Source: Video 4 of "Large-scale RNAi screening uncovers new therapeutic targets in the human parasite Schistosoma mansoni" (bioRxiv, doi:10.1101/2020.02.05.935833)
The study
The authors feed double-stranded RNA to adult worms in culture to knock down over 2,000 genes one at a time (RNAi), and watch the worms for visible defects. Some genes and candidate drugs are then followed up.

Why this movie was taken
It most likely belongs to the follow-up of two protein kinase genes, stk25 and tao, and shows live adult worms in a culture dish after RNAi of these genes, probably around day 13 of treatment. The numbering is inconsistent: the main text cites Video 4 for stk25/tao RNAi, but the supplementary list gives that number to worms treated with 10 µM compounds for 72 hours, so the treatment is not certain. Imaging is transmitted-light brightfield with no stain or fluorescent marker; dark and pale reflect only how much light passes through. The first and last frames show different fields, so the file probably joins several clips; which clip is which treatment, and whether a control is included, is not known. No clock or scale bar is visible in these two frames.

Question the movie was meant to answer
What are the body shape, posture and movement of the treated worms?

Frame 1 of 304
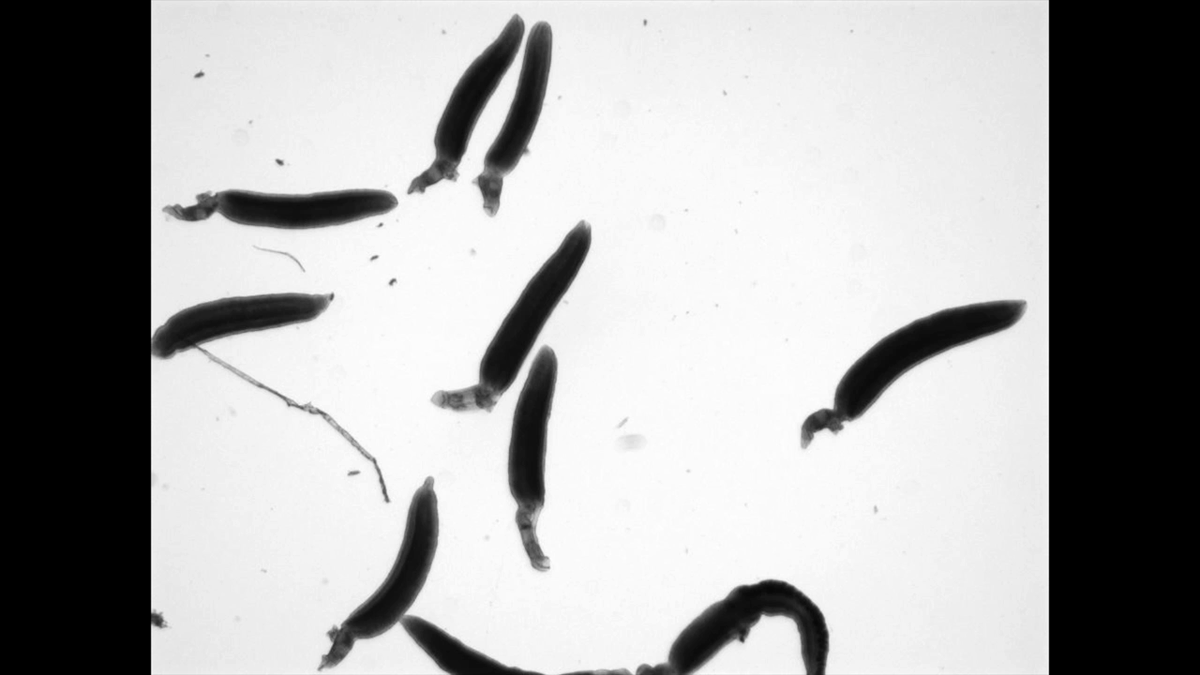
These are adult *Schistosoma mansoni*, flatworms that live in host veins. A living tegument covers circular, longitudinal and diagonal muscle, which is coordinated by the nervous system; the oral sucker at the mouth and the ventral sucker behind it grip the vessel wall or dish. Most of these worms are probably males, whose broad body behind the ventral sucker normally rolls into a canal that holds the slender female. Healthy worms in culture attach, stretch and undulate. The experiment asks whether treatment, probably RNAi of the kinases stk25 or tao, takes away that muscle control.

The worms look strongly contracted behind the suckers: the trunks that lie wholly in view are short, smooth cylinders only about 5–7 times as long as wide, so thick that little light gets through, perhaps helped by blood pigment in the gut. Control-RNAi worms in the study's own control movie, filmed at day 30, have trunks roughly 9–24 times as long as wide, so this shape is not simply what culture does to worms. The head ends remain thin, pale and variously bent, with sucker-like projections near the junction. One worm at the edge of the field is instead sharply curved: its front half is thick and smooth, its rear half thinner and crinkled, so posture is not uniform. The long thread beside another worm could be a fibre or female remnant. The trunks keep intact outlines, without obvious tegument rupture, but a single frame cannot distinguish paralysis from a brief contraction.

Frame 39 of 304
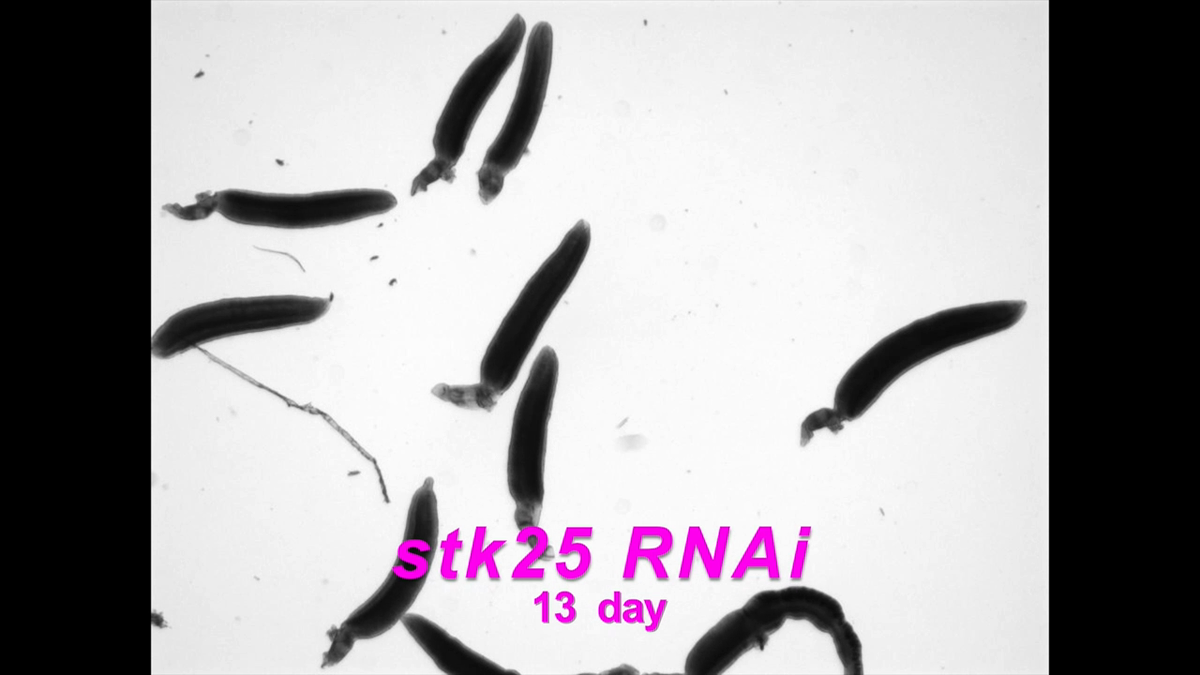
The caption now identifies this clip as stk25 RNAi at day 13. The worms are alive, but their movement is largely confined to the head end. The posterior trunks of nearly all of them hold the same length, thickness and bend, whereas several heads move: one of the paired worms shortens its head toward the trunk, the lower of the two central worms draws its head back, and the upper central worm swings its head about 9° away from its neighbour and then holds it. Some neuromuscular control therefore persists in front, while the trunk muscle seems locked in a shortened state. This favours sustained trunk contraction over a brief squeeze.

The crinkled worm at the edge of the field is the exception. Its arched trunk spreads sideways, and a shallow constriction forms on the rear limb, so the body wall there can still change shape, perhaps because knockdown had less effect. Its stubby head stretches out of the thick front end and then slips out of view.

STK25 is a Ste20-family kinase. The associated study links its pathway to muscle-specific gene transcription, but losing contractile proteins would not by itself obviously hold a trunk short. A nerve defect is also possible: acetylcholine relaxes schistosome muscle and serotonin excites it (PMC4055736, PMC3894222), so lost inhibition could leave muscle contracted. These frames cannot separate the two.

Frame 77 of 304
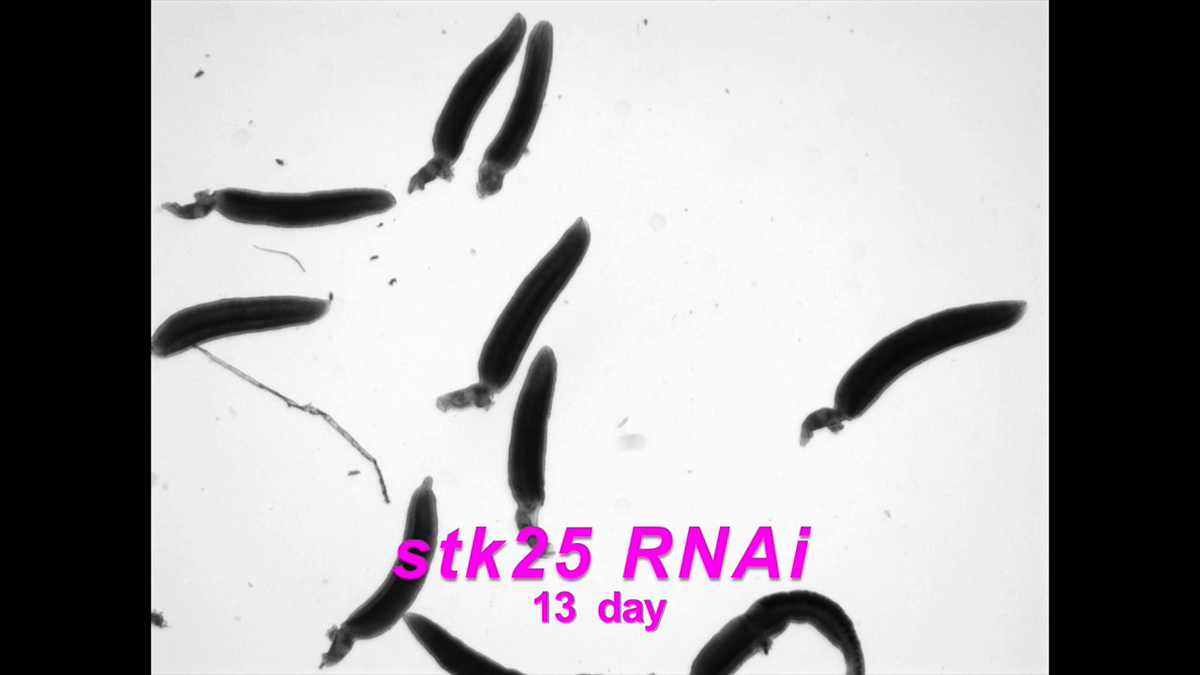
The stk25-depleted worms keep the same split between a fixed trunk and an active head. The upper central worm reverses its swing: its head turns about 12° back toward its neighbour, pivoting near the trunk junction, and shortens by roughly a seventh, while the trunk behind keeps its length and girth. The right-hand worm of the pair also draws its head in a little. Longitudinal muscle in the head can therefore still contract, probably more on one side during the swing.

The boldest movement is brief. A pale head with a flared tip, probably the oral sucker of the tapered worm at the edge of the field, rises into view, reaches toward the arched worm, and has sunk out of view again by the end of the interval. That head can therefore lift and reach as well as flex. Even so, none of these worms crawls.

The arched worm is still the exception. The shallow constriction on its rear limb shifts toward the tail and smooths out. This could be a weak contraction passing along body wall muscle, or a fold carried along as the arch opens. The unchanged trunks elsewhere strengthen the case for sustained shortening, but stillness alone cannot separate locked contraction from muscle that can no longer re-extend, or from lost nerve drive.

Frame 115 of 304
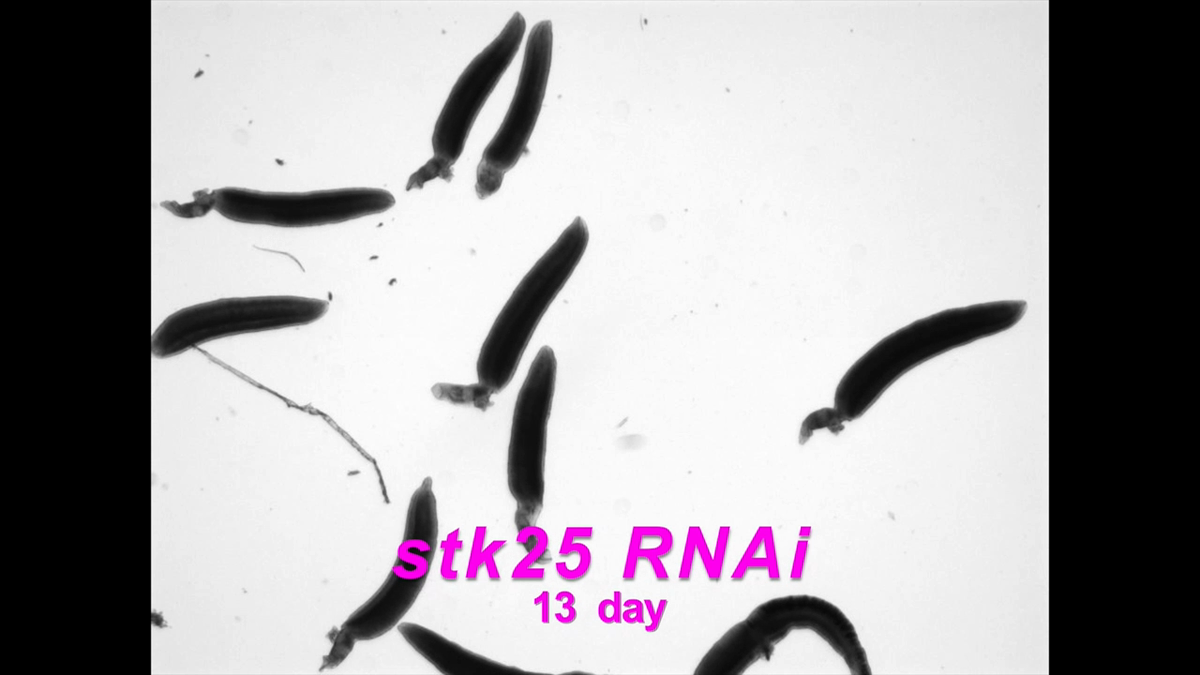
Head muscle in the stk25-depleted worms can still re-lengthen as well as shorten. The upper central worm reverses its earlier movement: its head gradually swings back away from its neighbour and straightens slightly, reaching a little farther from the trunk. Re-extension of a soft body usually needs longitudinal muscle to relax while circular muscle squeezes, so both actions probably survive in this head. Its trunk, like most others, keeps its length and girth, which places the failure mainly behind the ventral sucker.

Two worms at the edge of the field differ. The arched worm spreads its arch sideways again and its outline becomes more wrinkled, consistent with changing body-wall tone. Beside it, the tapered worm shifts its visible end and brings more of its body into view. Because the rest lies outside the field, active bending cannot be separated from being towed or pushed. No worm crawls visibly, and the weak head movements still produce no wave along the trunk.

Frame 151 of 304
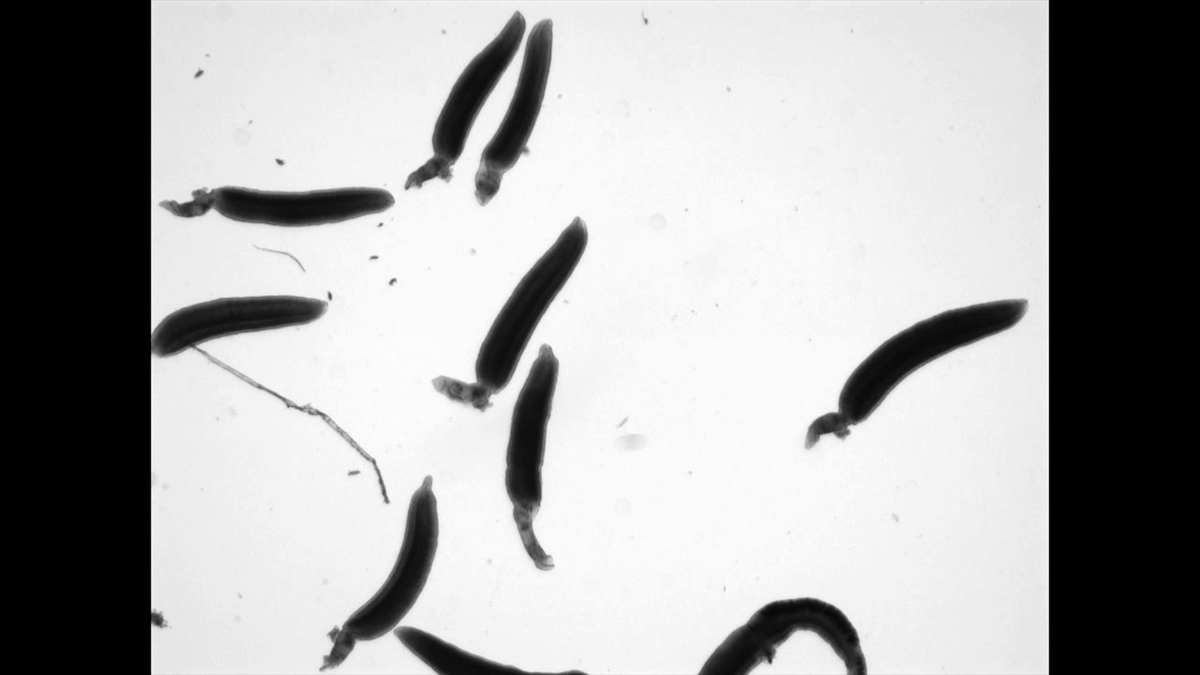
The stk25-depleted worms keep working their heads in small bends and length changes while the trunks stay short and thick. With the caption gone, the lower central worm shows a slender, curved head ending in a flared tip, probably the oral sucker. This head reaches slightly farther than before, and the right-hand worm of the pair also lengthens its head a little, so limited re-extension is not unique to one animal. The upper central worm tilts its head about 6° farther from its neighbour while keeping its reach, so this is bending without shortening.

The lower central worm also develops shallow notches near the front of its trunk, facing each other on the two edges. A ring-like narrowing of this kind may be weak local contraction of circular muscle, or passive folding as the head moves; it does not travel down the body. Its trunk may therefore not be completely inert, although shortening still dominates. The arched worm draws its bend in slightly and its far limb looks thicker, again showing a more flexible body. No worm visibly crawls.

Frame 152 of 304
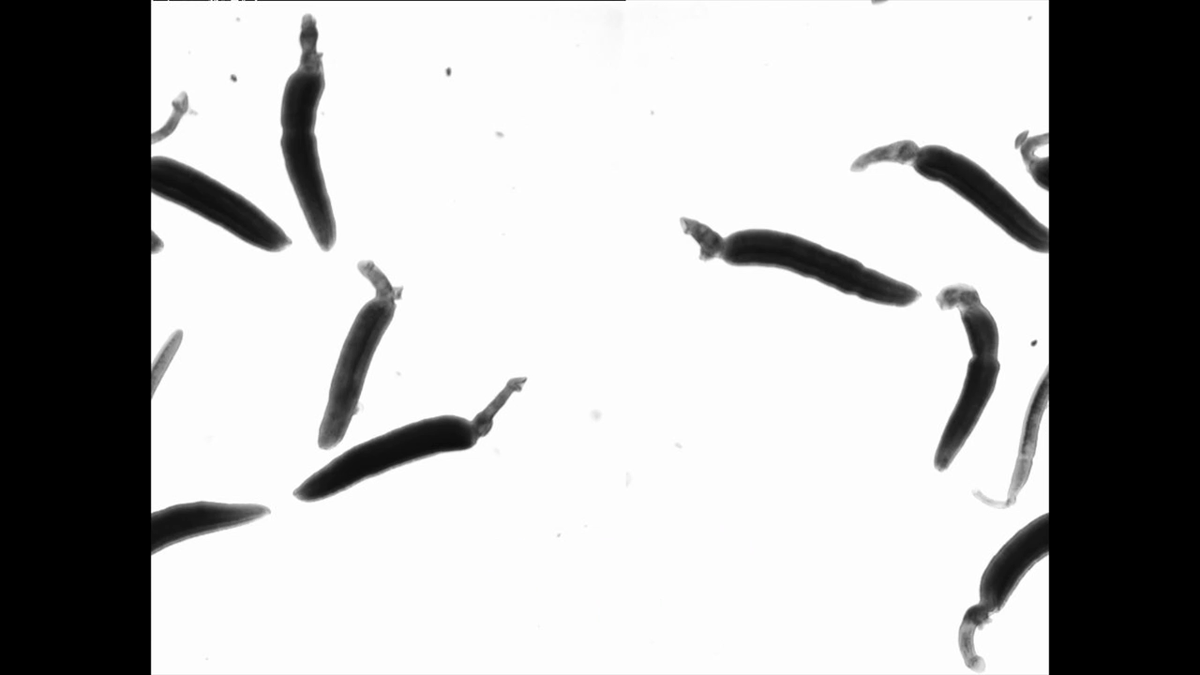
The movie cuts here to a different group of worms, so this is a second set of animals rather than a sudden change in the stk25-depleted ones. It may be the tao RNAi clip, but no readable caption identifies it.

These worms share the same abnormal posture: most have a short, thick trunk behind a much thinner, paler head. The resemblance would fit TAO and STK25 acting in one kinase pathway that maintains muscle, as the associated study proposes, if this is indeed tao RNAi. Posture varies, though. Several heads reach out as slender stalks, while one is hooked sharply over. That worm and another have a waist partway along the trunk, which could be local circular-muscle contraction or a passive kink. One trunk transmits more light, perhaps because it is less thickened or holds less gut pigment. A slender body at the edge, with patchy dark gut contents and a thin pale head beyond a small knob that is probably its ventral sucker, could be a female. Whether these trunks are locked needs later frames.

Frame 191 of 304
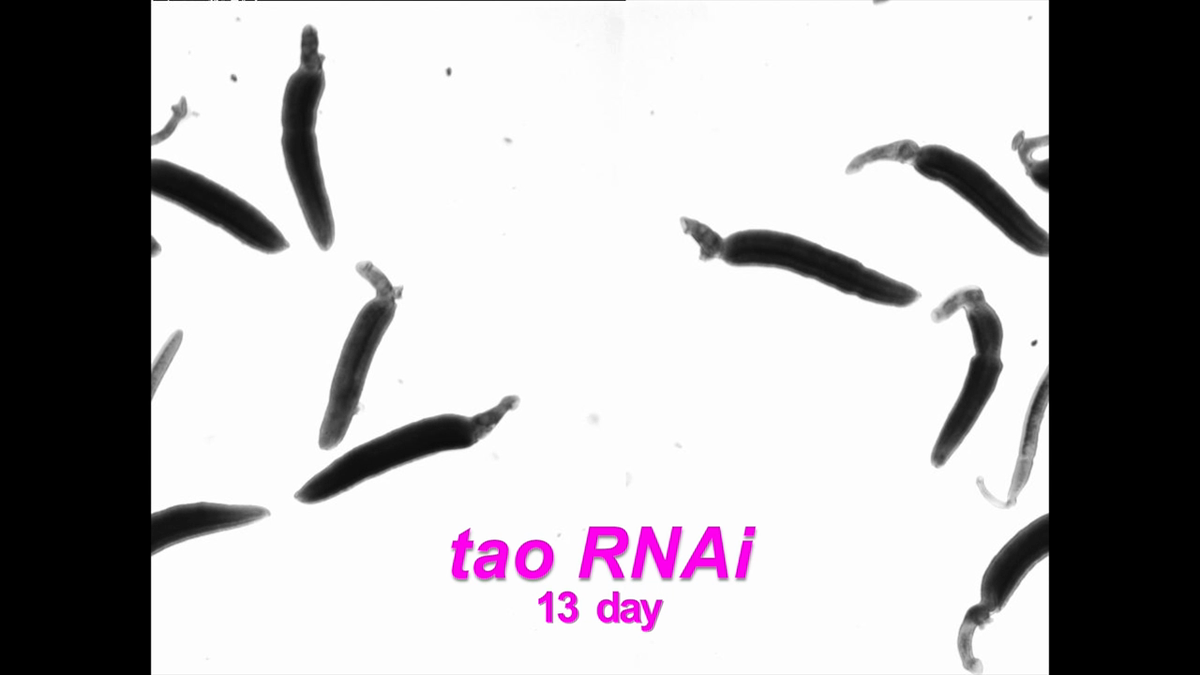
The caption confirms tao RNAi at day 13, and these worms show the same division as the stk25-depleted ones: heads that still work in front of trunks that hold their length, girth and bend. Two heads shorten. The slender stalk of the worm below the paler-trunked one draws back and thickens, and the head of the topmost worm also retracts, as expected when longitudinal muscle contracts at roughly constant volume. The hooked head does the opposite, gradually uncurling and reaching farther, so its muscle can still relax and re-extend. The quickest movement is in a head at the far edge, which lifts, drops back abruptly and starts to lift again, so fast bending is not lost everywhere.

The waists in two trunks keep their places. The hooked worm's holds its depth, while the topmost worm's becomes slightly shallower. Neither travels, which argues against a peristaltic wave and favours a local constriction or kink. The slender body, possibly a female, bends its pale head further round while its trunk keeps still.

The matching defects support TAO and STK25 acting together to maintain muscle function, as the study proposes, but similar posture alone cannot prove a shared pathway.

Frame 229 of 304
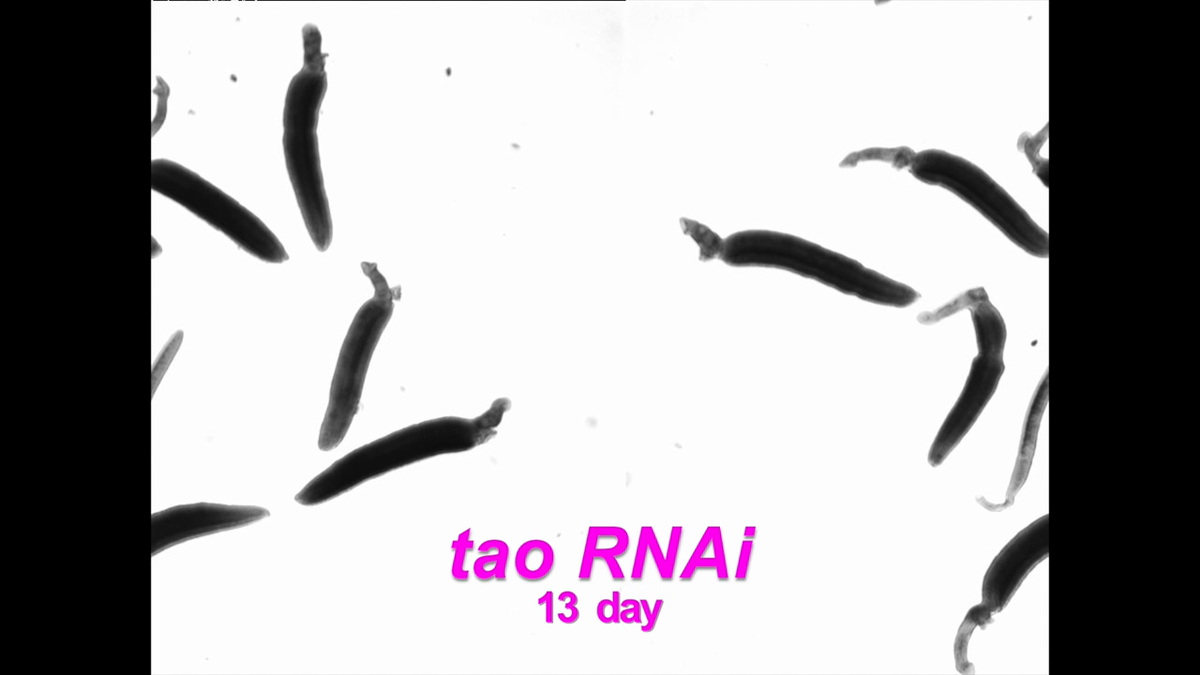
The tao-depleted worms keep driving their heads in independent, slow movements, each on its own course, while their trunks stay short and thick. The hooked head continues to uncurl steadily and is now a longer, thinner, straighter stalk. In the upper worm near the same edge, the head also straightens and reaches a little farther. Meanwhile the head of the worm below the paler-trunked one keeps shortening and kinks upward. Opposite length changes in neighbours at the same time argue against drift and for muscle working within each head.

The paler-trunked worm swings its head more upright, and the tip changes from rounded to flared, probably the oral sucker opening or turning into view. The head at the far edge swings and draws partly out of the field.

One dark trunk near that edge tilts by about 4° without changing shape, so it may be passively displaced. The waists still do not travel, and no wave passes from head to trunk. The slender body, possibly a female, reverses course: its pale head swings back down, then starts to shorten and thicken, so its head muscle also contracts while its trunk stays still.

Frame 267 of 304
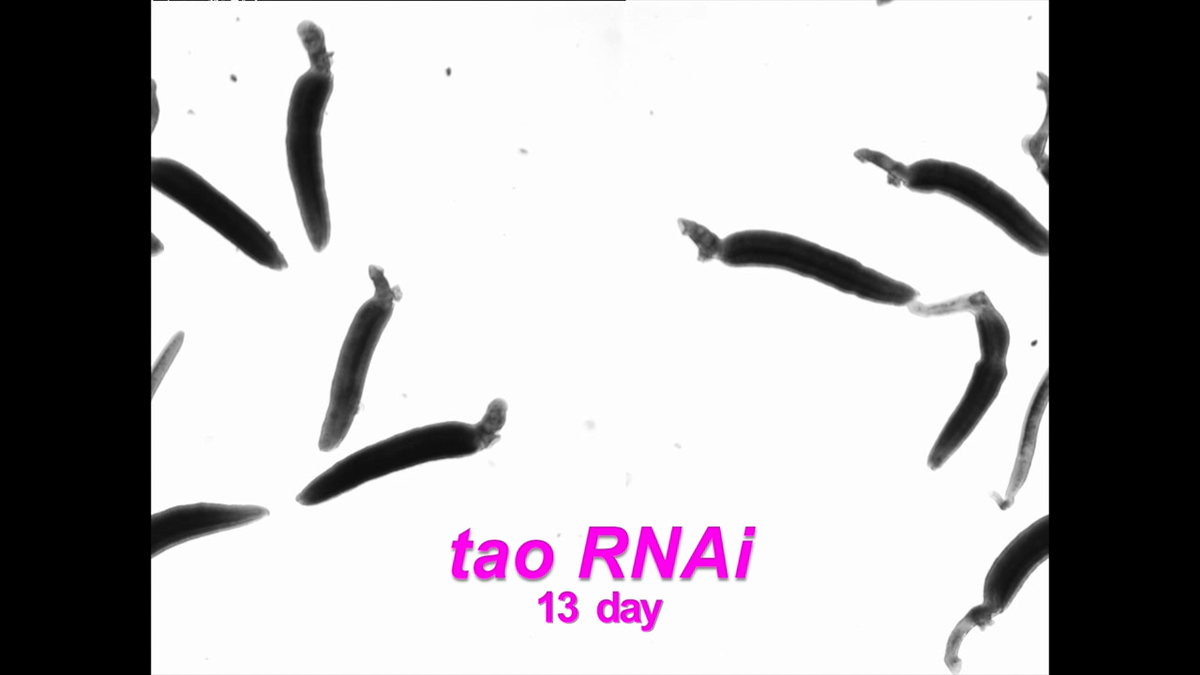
Head muscle in the tao-depleted worms can still reverse direction, while the trunks keep their short, thick form. The upper worm with the slender stalk, whose head had been reaching out, now swings it the other way and steadily shortens it, exposing what is probably the ventral sucker at the junction. Longitudinal muscle there can evidently still contract after extension. The visible part of its trunk tilts by about 7°, which could be weak bending or recoil from the head.

The hooked head continues its slow extension until its tip reaches its neighbour's tail; neither worm clearly responds yet, so attachment cannot be inferred. In the worm below the paler-trunked one, the head becomes a short, rounded bulb, consistent with further contraction. The slender body, possibly a female, completes the fullest cycle of the interval: its pale head contracts into a dense, dark knob, then begins to lengthen again.

The waists stay in place, although the topmost worm's is shallow now, and no wave enters a trunk. Continued head activity argues against whole-body paralysis, but does not show whether trunk muscle or its nerve supply fails.

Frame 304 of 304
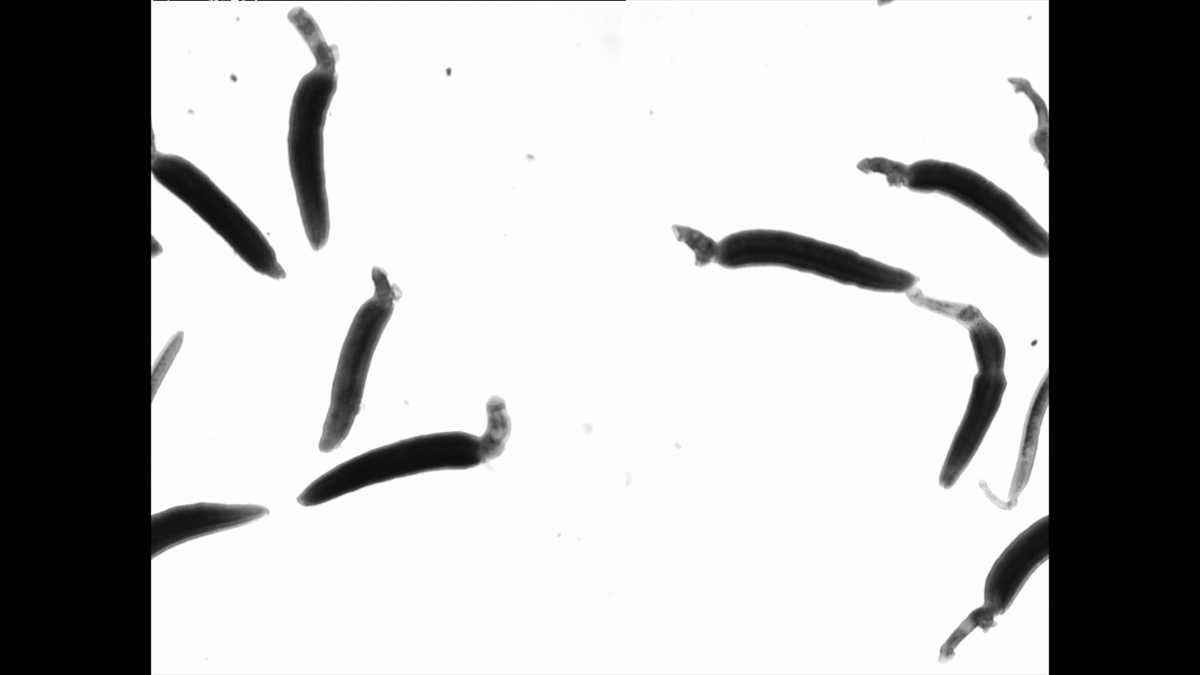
Head muscle in the tao-depleted worms swings back to extension, and one head now probably works as a strut that moves two trunks. In the formerly hooked worm, the head tip stays at the neighbour's tail while the bend at the head-trunk junction opens. Its own trunk swings away as a unit, its waist still deep, and the neighbour's trunk pivots about 5° the other way. The two bodies move apart, so the head is pushing rather than pulling; sucker grip may help but is not needed to explain it. Neither trunk visibly resists or bends, as expected of stiff bodies moved from outside.

The worm below the paler-trunked one turns its rounded head back into a curved stalk, so that contraction was reversible. The topmost worm also lengthens its head and bends it away, and its trunk waist is now less than half as deep as when this clip began. A worm at the lower edge straightens its curved head. The slender body, possibly a female, re-extends its contracted head into a curved stalk.

No trunk lengthens and no worm crawls. Both knockdowns thus end with working heads on shortened trunks, consistent with a shared role in muscle, but the movie cannot show whether muscle or its nerve supply fails.

